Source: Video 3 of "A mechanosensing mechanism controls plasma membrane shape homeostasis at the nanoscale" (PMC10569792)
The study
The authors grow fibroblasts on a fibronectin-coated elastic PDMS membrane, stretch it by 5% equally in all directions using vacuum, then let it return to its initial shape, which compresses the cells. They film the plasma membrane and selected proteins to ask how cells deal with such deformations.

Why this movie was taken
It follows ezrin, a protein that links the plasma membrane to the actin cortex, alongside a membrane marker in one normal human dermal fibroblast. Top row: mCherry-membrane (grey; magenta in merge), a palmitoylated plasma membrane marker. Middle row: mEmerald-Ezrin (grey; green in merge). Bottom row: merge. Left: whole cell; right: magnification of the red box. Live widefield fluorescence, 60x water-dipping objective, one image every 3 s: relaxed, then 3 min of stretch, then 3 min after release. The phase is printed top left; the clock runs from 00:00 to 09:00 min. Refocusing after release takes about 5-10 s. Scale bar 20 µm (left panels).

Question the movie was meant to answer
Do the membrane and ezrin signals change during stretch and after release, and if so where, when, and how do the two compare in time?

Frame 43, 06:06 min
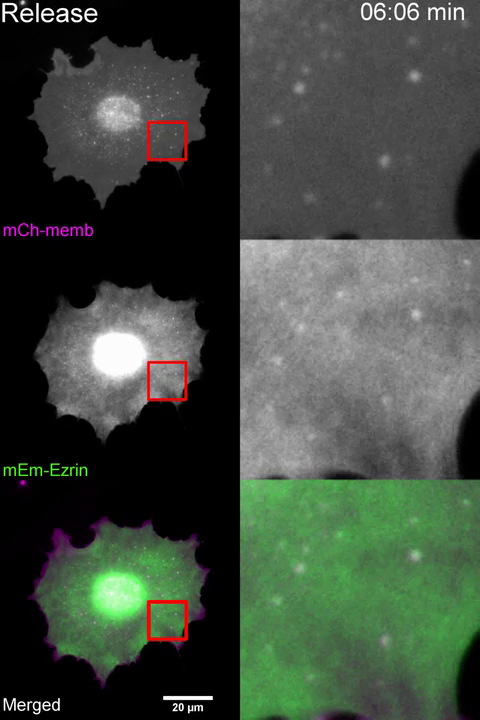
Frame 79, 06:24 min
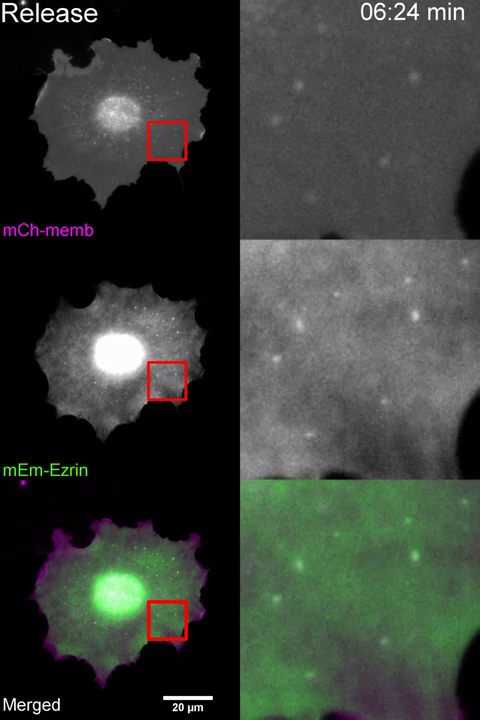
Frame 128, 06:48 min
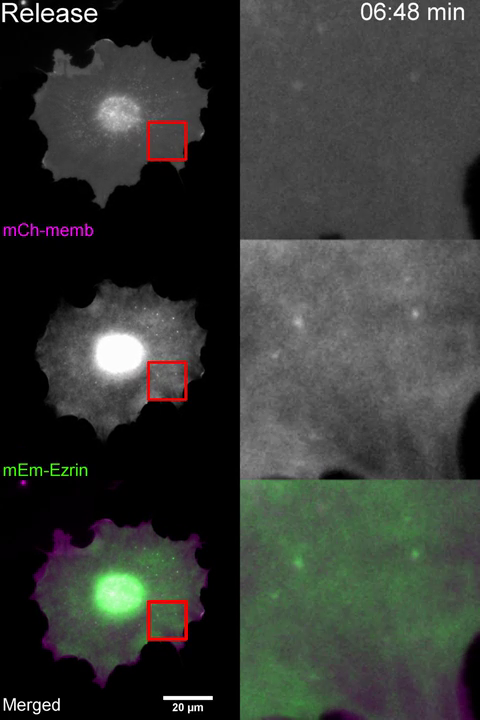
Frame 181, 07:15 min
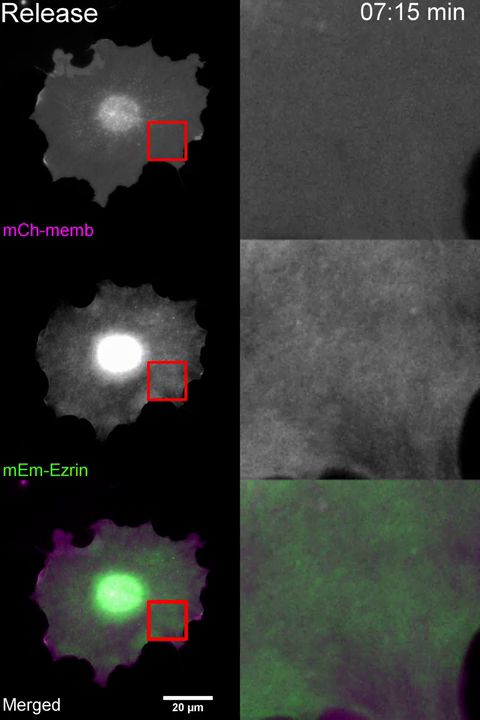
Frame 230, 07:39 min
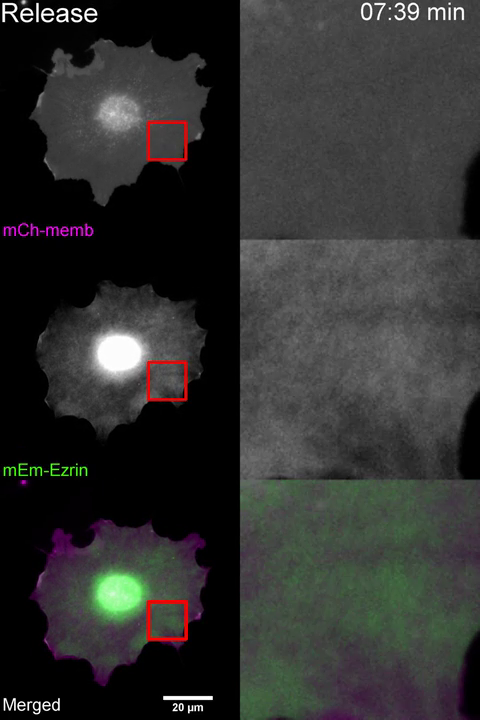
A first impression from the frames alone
Ezrin arrives after the membrane excess and leaves after it. Frames: membrane puncta are near their brightest in the first images after release (06:00-06:03), when ezrin at the future strong right site is almost undetectable. Ezrin there becomes clear by 06:06 and strong by 06:12-06:24, while the membrane spot fades. Ezrin is still visible at the right site after the membrane trace is lost, until about 07:27-07:33. Known: open ezrin can link PIP2-rich membrane to F-actin. Inference: membrane buckles passively first, then is re-attached to newly assembled cortex, and ezrin is held by residual actin after the fold has flattened. Alternatively, a shallow fold persists below membrane detection.

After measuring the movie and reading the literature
Ezrin reaches membrane folds late, fades more slowly
When a stretched skin cell is let go, small membrane bumps appear at once and, at the bumps where the anchor protein ezrin can be detected, it builds up about 20 seconds later and fades more slowly, as the paper itself already plots.

Two results limit the finding. Ezrin does not measurably gather at most folds: 6 of 27 pass a strict comparison with random places in the same cell, 8 of 27 a loose one. And ezrin is not generally the last signal to vanish: among ten sites it disappears into noise later at four, together with membrane at one and earlier at five. These are one cell's folds.

Where ezrin is detectable, the order is clear. Membrane is brightest at 0-6 s after release, ezrin at 18-36 s, later at 6 of 6 sites; its half-decay is also later at 6 of 6. At the strong right site ezrin climbs from 0.11 to 0.47 over five images and peaks at 24 s. So arrival after the membrane and slower fading are seen; departure after the membrane, as complete outlasting, is seen at one site only. There an ezrin remnant remains at 72-93 s without detectable membrane. Two other sites show weak membrane without significant ezrin in that window, and a fourth shows both.

Could the delay be technical? The ezrin zoom may be blurred in the first two images, by one of two edge measures; this could hide early ezrin but not its rise from 6 to 21 s. The mean peak stays at 18 s in raw counts. A green membrane marker in another movie peaks at 0 s at 6 of 6 folds, so green fluorescence does not by itself come late. Full-length IRSp53 is not a clean control: bright at once on average, but many single sites, and the paper's cells, peak later.

The reader's mechanism is untested. No movie combines ezrin and actin, and no ezrin mutants were filmed. Passive buckling followed by cortical reattachment fits and is the authors' own view. Retention on residual actin is unnecessary: ezrin gained in proportion to membrane and lost with a lifetime of about 14 s fits the mean curve, R2 0.956, though single sites less well. A shallow invisible fold is equally open.

The paper reports the order directly. Figure 2H appears to show this right site; Figure 2I plots ezrin peaking near 25 s and fading more slowly; Figure 2J pairs peak times in 14 cells, p=0.0001. The text places ezrin 10 s behind actin. Earlier work covers passive folds and ezrin's need for I-BAR partners on negative curvature. The unclaimed residue is one short-lived remnant, too little to call new.

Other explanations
1. Ezrin held by residual actin after the fold flattens (reader's version): compatible with 1 of 10 sites at 72-93 s; 2 of 10 show the reverse. No actin in this movie; mean actin in Video 2 is at baseline by about 60 s. About 10%.
2. Shallow fold below membrane detection: compatible with the same site (membrane 0.023, p=0.15); cannot be separated from slow exchange. About 15%.
3. Early ezrin defocus alone: can hide part of 0-3 s, not the later rise; metrics disagree. About 4%.
4. Green-fluorophore effect: GFP-membrane peaks at 0 s at 6 of 6 sites, but in another cell. Full-length IRSp53 is a weaker control than I first used: it starts high but peaks late at many sites and in Fig 3G. Below 1-2%.
5. Bleaching or display scaling: raw-count peak still 18 s. About 1%.
The absence of ezrin at weak folds may be only a detection limit: the ezrin null SD (0.026-0.062) exceeds the membrane one after 0 s.

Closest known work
Nearest: PMC10569792 (opened), the source: same movie, same order, 14 cells. Left over: ezrin remnant at one site, and no detectable ezrin at most weak folds.
PMC4490354 (opened): passive, almost instantaneous fold formation and active actin-dependent resorption; no ezrin in passages read.
PMC6167055 (opened): ezrin does not sense negative curvature alone, I-BAR partners enrich it; no stretch timing.
PMC7817837 (opened): RhoA-ROCK activates ezrin as bleb cortex reforms; larger, pressure-driven structures.
PMC4632591 (opened): theory in which ezrin-like links and cortex reform before bleb retraction.

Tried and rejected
My first count of 10 of 10 used sites chosen partly by ezrin; replaced by a test of all 27 folds, 6 passing. Fixed-centre traces missed ezrin at some sites. Threshold loss times gave no consistent order. Blur simulation, larger aperture and raw counts did not remove the delay. Full-length IRSp53 as a no-delay control was downgraded and replaced by GFP-membrane. Late ezrin rises at weak sites were discarded as background drift. Video 9 has seven sites and a faint partner, so is weak evidence.

